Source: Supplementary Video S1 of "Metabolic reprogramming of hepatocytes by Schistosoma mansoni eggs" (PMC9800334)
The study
The authors ask how eggs of the parasitic flatworm Schistosoma mansoni interact with the metabolism of host liver tissue, using infected Syrian hamsters, human cell lines and isolated eggs kept in culture.

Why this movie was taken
It is a confocal live-imaging test of isolated eggs kept with a fluorescently labelled fatty acid. The eggs were freshly isolated from livers of infected hamsters; no host cells are described for this recording. Green is fluorescently labelled oleic acid (flOA, excited at 488 nm; the methods give 50 µg/ml mixed with 200 µM oleic acid for egg cultures). Red is the eggs' own autofluorescence (excited at 561 nm), used to show egg contours. Single panel with several eggs in the field. One image was taken every 20 s for about 30 min; the printed clock (h:min:s) runs from 00:00:00 to 00:29:40. Scale bar 50 µm. The paper does not say whether frames are single planes or projections, or how long after adding flOA recording began.

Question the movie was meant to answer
Does the labelled fatty acid signal in or around isolated eggs change over time, and if so, in which eggs, when and where?

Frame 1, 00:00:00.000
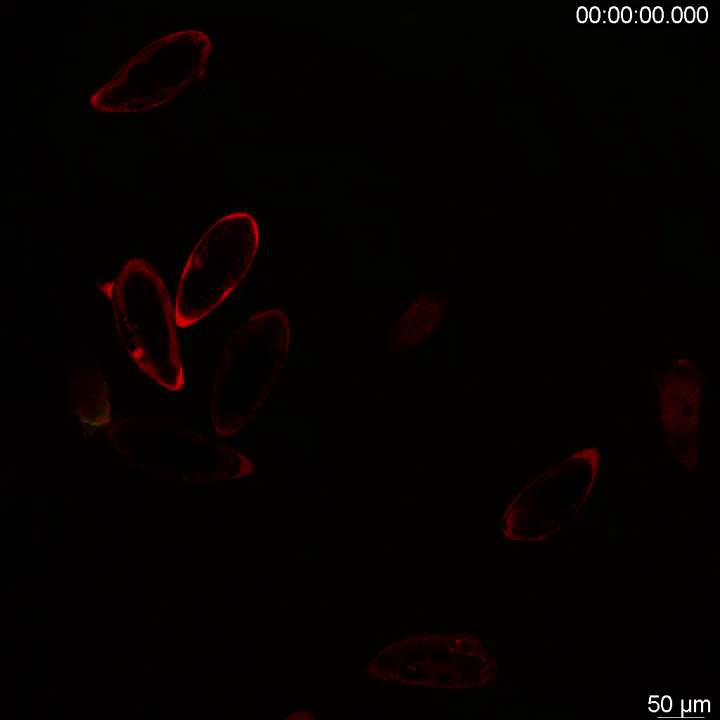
Each egg is a living Schistosoma mansoni embryo or larva (miracidium) packed inside a rigid shell of cross-linked protein, which carries a lateral spine; one egg in the cluster shows it clearly. Other work describes fine pores crossing this shell and cellular envelopes beneath it, a route for host nutrients in and secreted antigens out. Schistosomes cannot make fatty acids from scratch, so an egg lodged in liver must live on yolk-derived reserves, host lipid or both. With hepatocytes absent, the experiment asks whether an egg itself takes up oleic acid, and whether the label stays on the shell or reaches the tissue inside.

At the start, almost no egg holds detectable flOA. Shell autofluorescence traces intact, mostly hollow-looking outlines, but the dark interiors do not mean empty eggs, since unlabelled larval tissue may simply fluoresce weakly; developmental stage and viability cannot be judged. Shells differ in brightness, probably partly because eggs lie at different depths. The exception is one partly visible egg at the edge of the cluster, where weak flOA-channel signal caps one end. That could be early uptake, lipid stuck to the shell or attached host residue, or local autofluorescence; only its later behaviour can help separate these.

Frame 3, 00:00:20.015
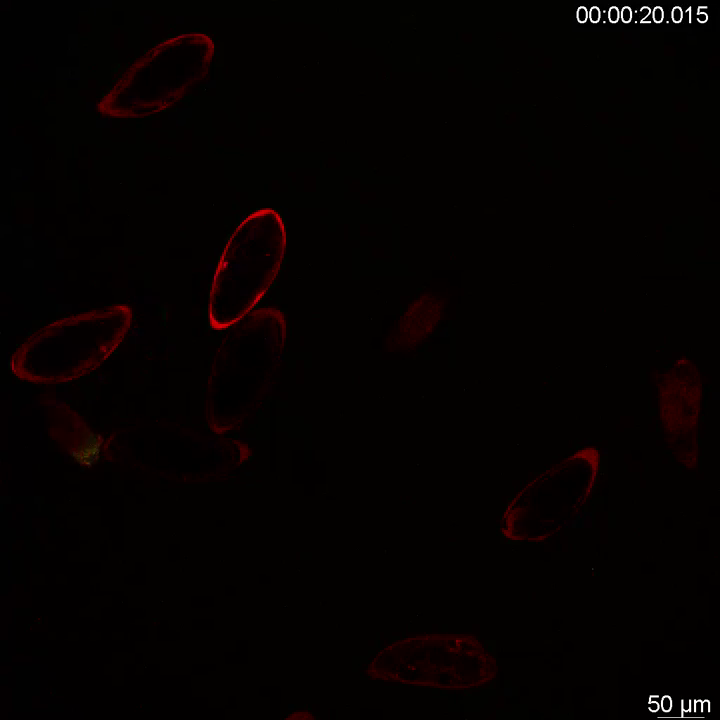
The eggs have not detectably taken up more flOA in these 20 s, but several have been moved, most likely by fluid flow or settling. A shelled egg has no means of swimming, and while the cluster shifts and the egg beyond it drifts slightly, the eggs across the field stay put, which argues against movement of the whole dish or stage. The spined egg swings well away from its neighbour and its spine disappears from view, probably because it rolled and carried the spine out of the optical section, not because the spine was lost.

The displacement does provide one useful test: the flOA-channel signal travels with the same end of its egg as that egg turns. It therefore belongs to the egg or to material stuck to it, rather than to label drifting past. The patch now looks broader and more granular, but the egg's new tilt could expose more of it, so this is not yet evidence of uptake.

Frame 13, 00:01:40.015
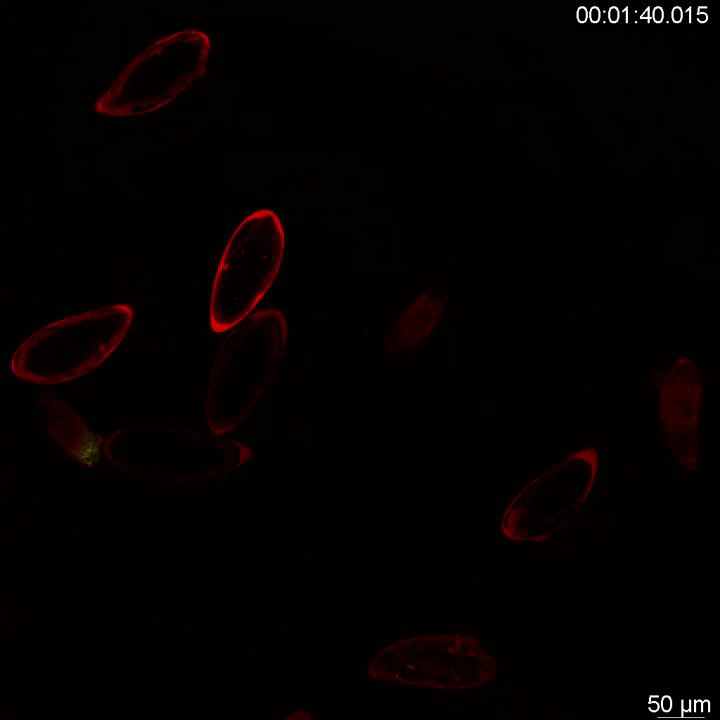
One egg is probably already gaining flOA, though slowly. Over these 80 s the signal at its labelled end rises steadily, by about a third in total, while that egg's own autofluorescence rises by less than a tenth and the other eggs brighten by some 10 to 20%. A change in focus could therefore supply part of the gain, but probably not all of it. Because this egg now lies almost still and the label stays confined to the same end, its earlier broadening came mainly from the egg's turn rather than rapid entry of fatty acid. A patch that strengthens in place fits either slow uptake at that end or lipid adhering there.

The cluster has largely come to rest. Only slight shifts remain, mainly in the isolated egg beyond it, and the faint shell beside the labelled egg becomes clearer, probably through settling or focus drift. The other eggs share the same medium yet remain without detectable label, so exposure alone does not produce visible accumulation on this timescale; a shell barrier, low larval activity or simply too little time could each explain that.

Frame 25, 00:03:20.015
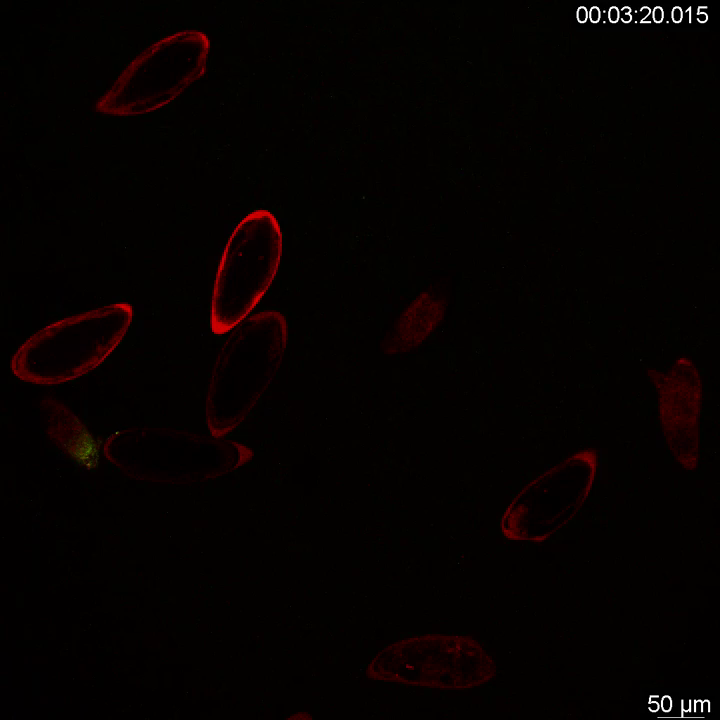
The labelled egg keeps accumulating flOA: over these 100 s its signal grows by roughly 40% and begins to reach back from the labelled end, while its own autofluorescence stays almost level. The egg lies still and most shells brighten far less, so slow uptake or progressive binding at that end explains the gain better than focus alone. The interiors of the other eggs stay unlabelled. Oleic acid that freely crossed the shells and accumulated in larval tissue should raise the signal in many eggs together, so entry here is restricted to a particular egg.

A tiny flOA-channel speck on the neighbouring egg's shell, near the labelled egg, is barely detectable at the start of this interval and becomes several times brighter by its end. It is probably a lipid particle stuck to the shell that is growing, coming into focus, or both; being a point, it says little about uptake by the larva.

The brightest-shelled egg keeps its place while a spot along its inner wall fades from the section. Slow focus drift explains this without larval movement.

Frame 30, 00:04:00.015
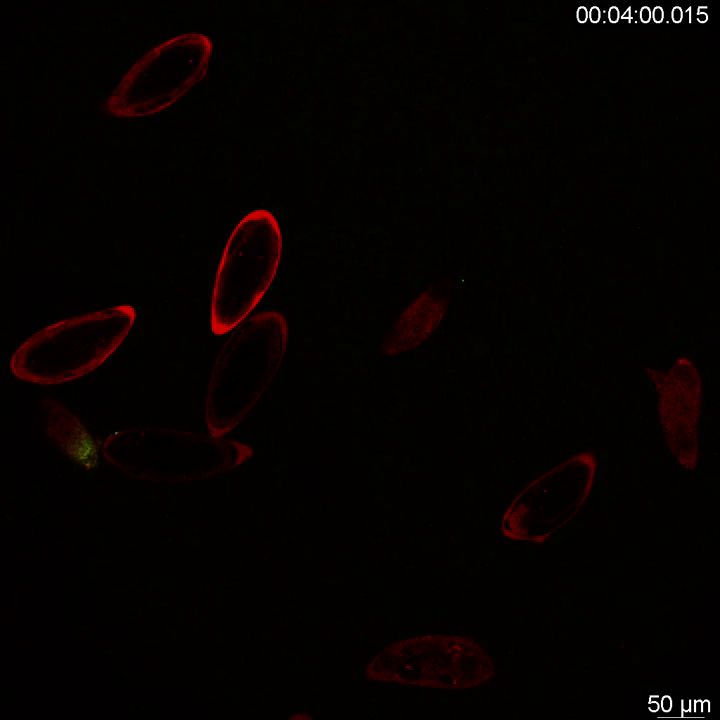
The labelled egg continues its slow gain: over these 40 s its signal rises by about a sixth, with the patch in the same place and reaching slightly farther back. Most other eggs brighten by about a tenth or less in autofluorescence, so focus may contribute, but the step continues the rise of the previous minutes. The other larvae's interiors stay without detectable label. The speck on the neighbouring shell persists in place, strengthening the view that it is a stuck particle; it has scarcely grown and has not spread inward.

Some label also seems to travel through the medium as small particles: a tiny flOA-channel speck lies at successive positions in open medium, ending just beyond the tip of the dim central egg without evident attachment. If it is a single particle, it moves about 2 to 3 µm per second, which suggests that gentle flow persists and can bring lipid droplets or aggregates to shells. Adhesion from outside thus remains a plausible source of local label.

The isolated egg beyond the cluster shifts by a few micrometres and its narrow end dims, probably as it tilts out of the optical section, with no sign of larval activity.

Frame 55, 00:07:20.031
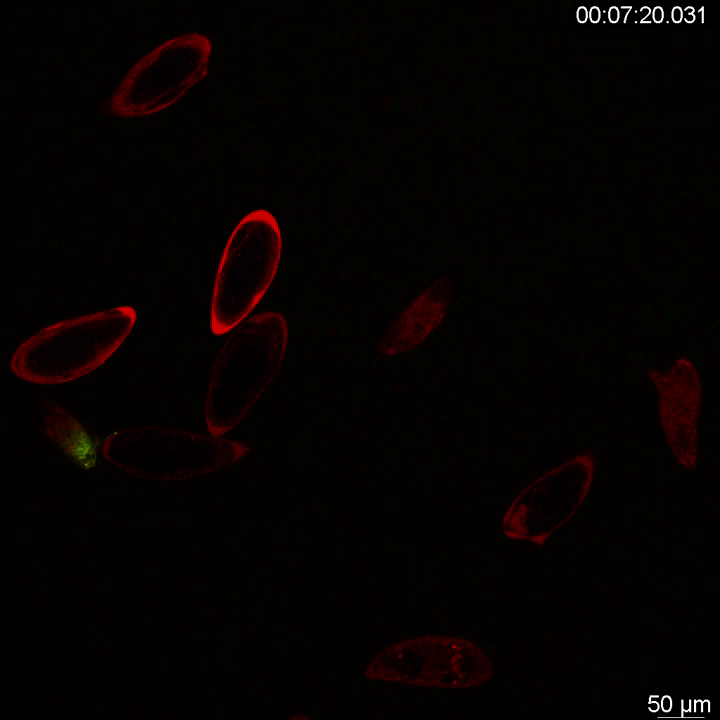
The labelled egg goes on gaining flOA, and the rise is now plain: over these 200 s its signal grows by about 60%, becoming denser at the same end and reaching farther along the body. The gain is steady for the first two and a half minutes and levels briefly at the end. The egg stays nearly in place and the other eggs' autofluorescence rises by little more than a tenth at most, so local accumulation fits better than another turn or a focus shift. Fatty acid may be entering through a permissive or damaged part of the shell and partitioning into membranes or lipid stores beneath, but progressive adsorption outside would look similar in this oblique section.

The other larvae still hold no detectable label despite the shared medium, so the difference probably lies in the egg's shell or physiological state. The speck on the neighbouring shell persists without spreading, as expected of an adhering particle.

The isolated egg's spine becomes clearer and internal spots in the lowest egg change, probably through slight tilting or focus drift; neither demonstrates larval movement.

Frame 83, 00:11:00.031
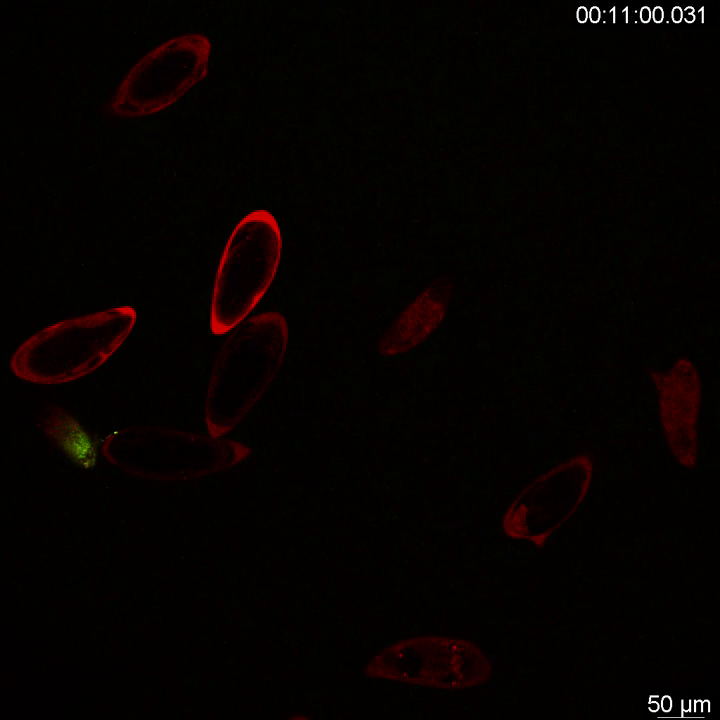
The labelled egg keeps accumulating flOA, and the label is advancing from its end along the body. Over these 220 s the total signal rises by about 30%, yet the original tip gains little; most of the increase lies just behind it and toward the middle, and the far half picks up its first weak label. The egg stays in place, so this fits slow movement from a favoured entry site through tissue or lipid-rich material, although adsorption progressing along the surface remains possible. The main speck on the neighbouring shell becomes about twice as bright, as expected if lipid keeps sticking there, and the other larvae remain without detectable label.

Two eggs change inside nearly stationary shells. In the egg above the labelled one, a notch-like fold appears along the inner wall near its narrow end by about 8–9 min and persists; in the uppermost egg, an inner contour separates from the shell at the narrow end from about 9:40. A living larva or its envelope could be shifting, so unlabelled eggs need not be dead, but a slight roll or focus drift could reveal the same structures.

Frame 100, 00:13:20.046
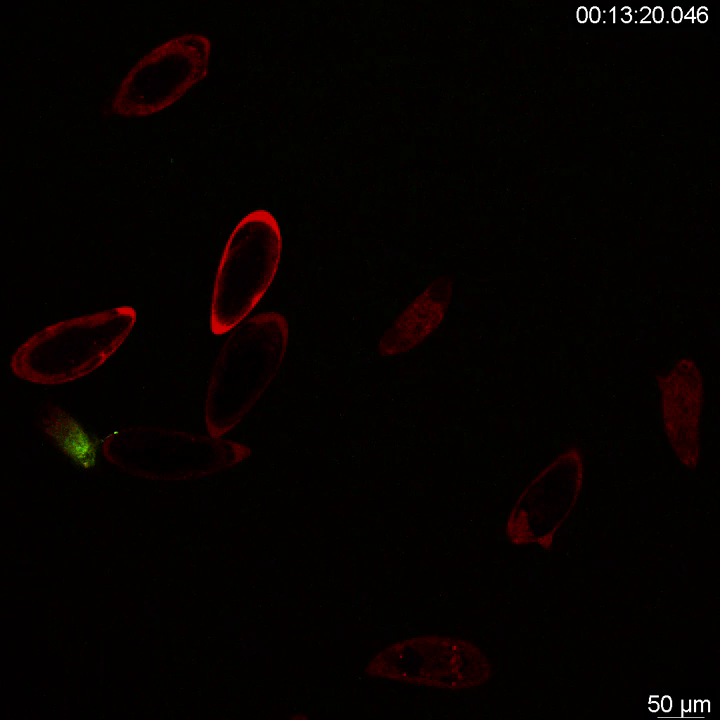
The labelled egg keeps gaining flOA: over these 140 s its signal grows by about a fifth and fills in a little farther from the labelled end, while the opposite end stays almost free of label. The egg barely moves, so slow accumulation remains the best reading. Entry into tissue still cannot be told from build-up on the surface. The other larvae show no detectable label, and the specks on the neighbouring shell neither spread nor move inward.

The isolated spined egg pivots as a rigid body, mostly between 11:20 and 11:40. Shell, spine and the mass inside its spined end turn together, so weak flow probably pushed it.

In the uppermost egg, the gap at the narrow end closes by about 13:00, while a new one opens between contents and shell at the broad end from about 11:20. A larva or envelope shifting toward the narrow end would do both, although a slow tilt could too. In the egg above the labelled one the fold becomes less distinct. The central and far eggs also reveal new detail at their ends, so slight tilt or focus drift contributes.

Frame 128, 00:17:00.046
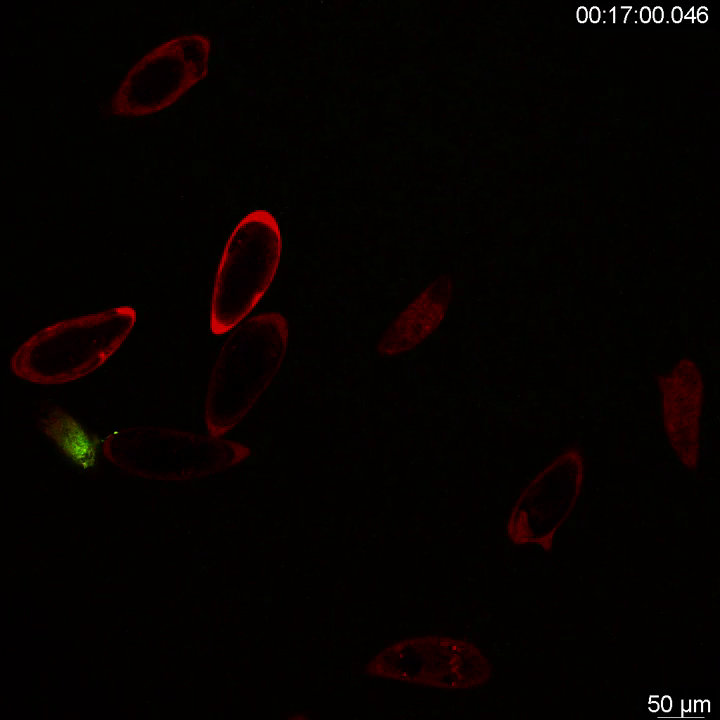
The uppermost egg gives the best evidence so far of a living larva. Inside its still shell, the contents at the narrow end, where the earlier gap had closed, pass three times through the same sequence about a minute apart: a wall lifts away from the end (13:40, 14:40, 15:40), a slit lies along one side (14:00, 15:00, 16:00), then the space closes (14:20, 15:20, 16:20). Focus drift or a passive roll cannot easily produce such repeats, and the neighbouring eggs do not show them. A miracidium contracting rhythmically is the likely cause, although images 20 s apart could hide faster beats. In other work, S. mansoni miracidia twitch inside the shell, a sign of viability [PMC3078923].

The labelled egg continues to accumulate flOA. Over these 220 s its signal rises by about a quarter, and weak label now tints more of the body toward the opposite end. That gradient fits slow spread from a favoured entry site, although adsorption along the surface could look similar. The neighbouring shell's specks stay put, and no other egg gains detectable label. If the uppermost larva is alive, a live larva can remain unlabelled in this medium; a damaged or unusually permeable shell could explain the labelled egg.

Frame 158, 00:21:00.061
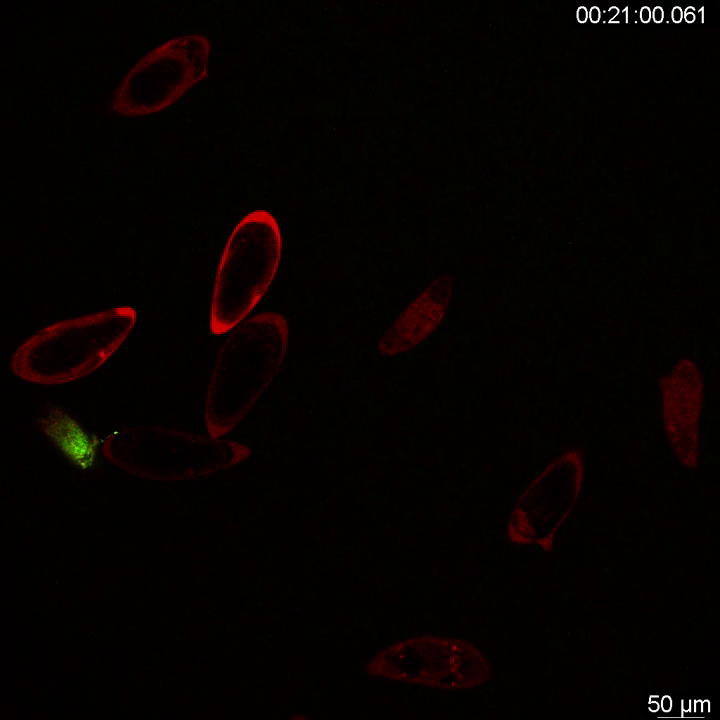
The labelled egg's flOA is spreading along its body proportionally faster than it is intensifying at the original end. Over these 240 s the half toward the opposite end gains about half again, while the brightest region gains about a fifth and the egg stays in place. This levelling gradient, with both parts still rising, fits continued entry at a favoured site and partitioning into membranes or lipid along the body. Adsorption along the shell remains possible, and the far tip still carries little label. The specks on and beside the neighbouring shell stay put, and no other egg gains detectable flOA, so general uptake still has not begun.

Inside the isolated egg, a dark gap opens between the mass and the shell at the spined end at about 17:20–18:20, and the mass changes from finger-like to wedge-like while shell and spine hold still. In the uppermost egg the narrow end now stays closed, without the earlier repeated opening, and its broad-end gap becomes more granular. Shifting larvae or envelopes could explain the isolated egg's change, but so could focus drift, since the central egg also shows new internal texture.

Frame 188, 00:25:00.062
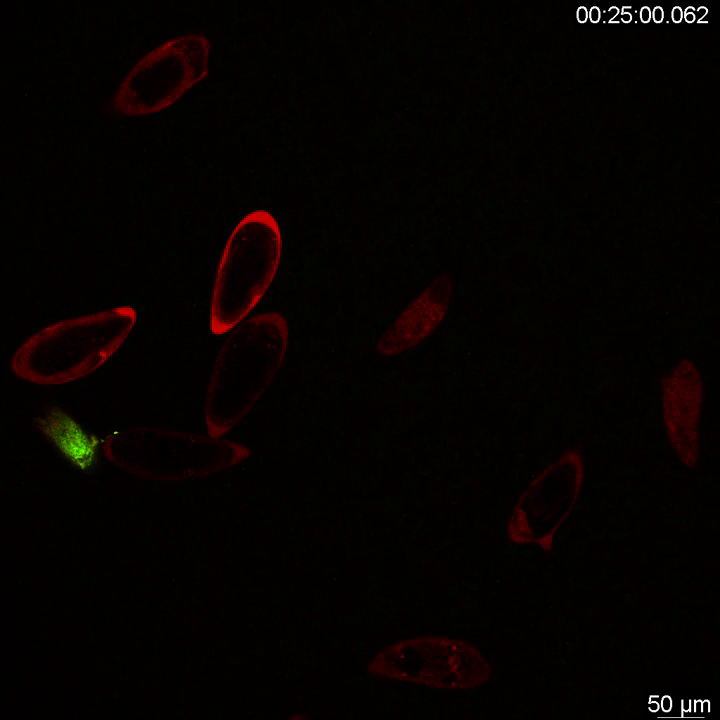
The labelled egg's flOA continues to rise and to spread toward the opposite end. Over these 240 s the total grows by about a fifth: the far half gains roughly a third or more from a low level, leaving only the extreme tip faint, while the brightest region gains some 10 to 20%. The rise is gradual and the egg stays in place, so progressive loading along the body remains the best reading. The granular texture would suit label partitioning into membranes or lipid stores, but lipid coating an irregular surface could look the same. A small tuft on the side facing the neighbouring egg also becomes more distinct, in line with specks leading to the neighbouring shell; it is probably adhering lipid or leaked material. The specks stay put, and no other larva gains detectable label, so uptake remains particular to one egg.

Inside the still isolated egg, the wedge-shaped mass largely keeps its form. The egg above the labelled one shows a clearer dark cleft by its inner wall, which could be a shifting larva or envelope, though slight focus drift is not excluded.

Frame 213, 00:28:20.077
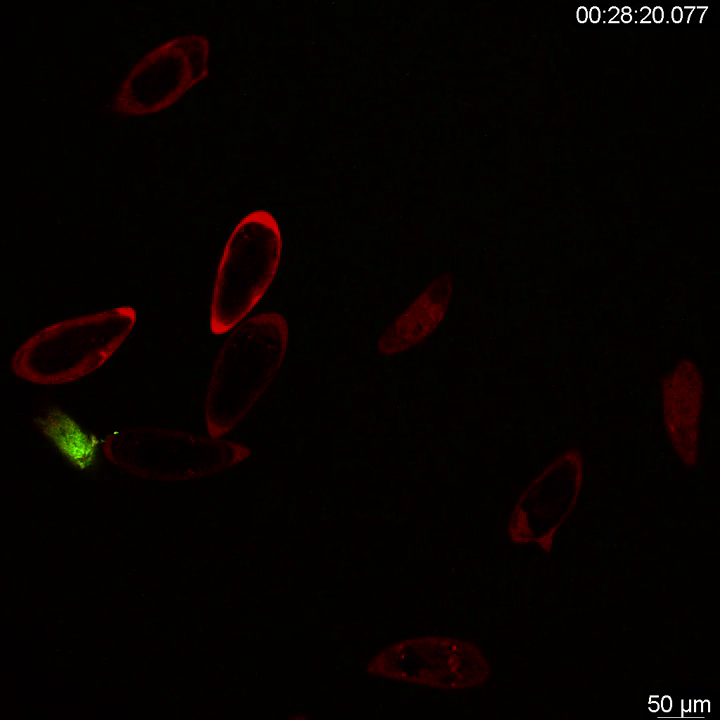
The labelled egg is still loading flOA. Over these 200 s its signal gains about a further tenth; the weaker half fills in slightly and looks more even, while the originally labelled end stays brightest and the far tip faint. The rate is lower than in the preceding four minutes, but it dipped just as much between about 7 and 11 min and then recovered, so this does not yet show that binding sites are filling. The egg lies still, so the gradual gain and retention fit label held in membranes or lipid stores. Firm binding to the shell would persist just as well. The tuft and the neighbouring shell's specks stay in place, so surface-bound lipid next to this neighbour has not led to visible entry. No other egg has gained detectable label after more than 28 min, which still points to a difference between eggs in permeability or condition.

In the egg above the labelled one, the dark cleft by the inner wall has closed or left the section, and the isolated egg's wedge-like mass has a more ragged inner edge. Both shells stay still, so shifting larvae or envelopes remain possible, as does slight focus drift.

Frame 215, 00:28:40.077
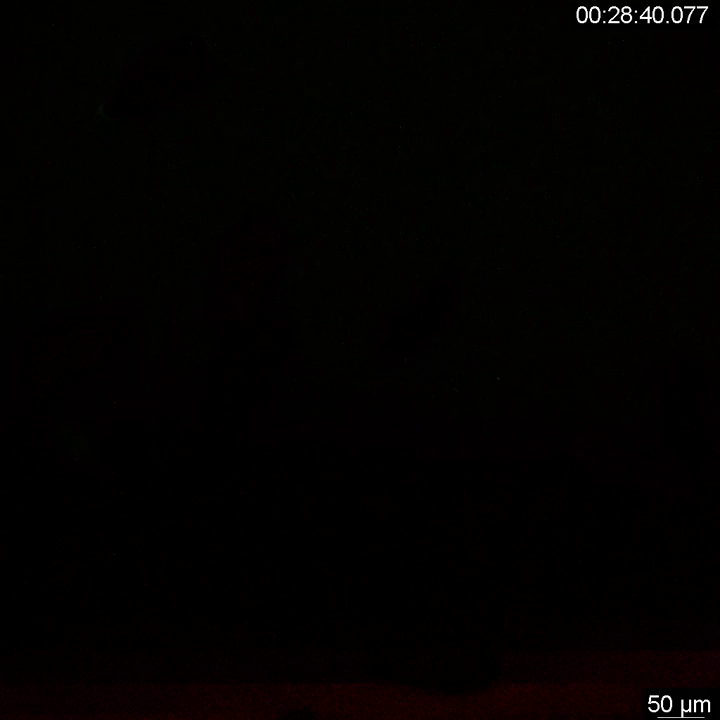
The eggs almost certainly have not changed biologically in these 20 s; the recording has lost their signal. The labelled egg's flOA and the autofluorescence of every shell fade to near black together, along with the specks on the neighbouring shell. A shell of cross-linked protein cannot lose its fluorescence this fast, and no release or breakdown of fatty acid in one egg would darken the others. The cause is probably an abrupt loss of focus or a change in illumination or detection. Uneven background, with a faint glow along one edge of the field, also points to a disturbance of the imaging.

Several eggs remain as faint silhouettes at their former places, and a trace of flOA-channel signal marks the labelled egg, so neither washing away nor lysis of the eggs is a likely explanation. Residue of the earlier image from video compression could contribute to these traces, however. This frame therefore cannot show whether the label is still retained, and says nothing about uptake or larval movement.

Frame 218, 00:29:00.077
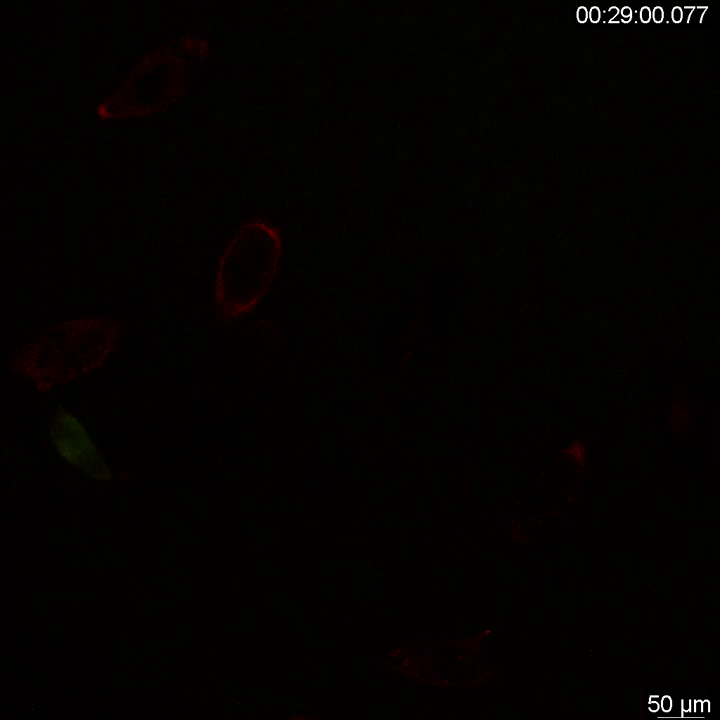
The eggs kept their label and their integrity through the blackout: shell autofluorescence and flOA return together at the former positions, confirming that the loss was an imaging disturbance and not washout, lysis or release of fatty acid. The signal is dimmer, and some shells appear only in part while the central egg is barely visible, so the optical section has probably shifted. Brightness and internal structure cannot be compared with earlier frames.

The labelled egg still stands alone in holding detectable flOA. Its label now fills a narrow, spindle-shaped profile fairly evenly from end to end, whereas neighbouring shells show up mostly as rims. A filled profile leans toward label in tissue beneath the shell, but a section grazing a coated surface could look the same, and the new evenness need not mean further spread. The other larvae's interiors remain without detectable label, although weak label could be missed at this brightness.

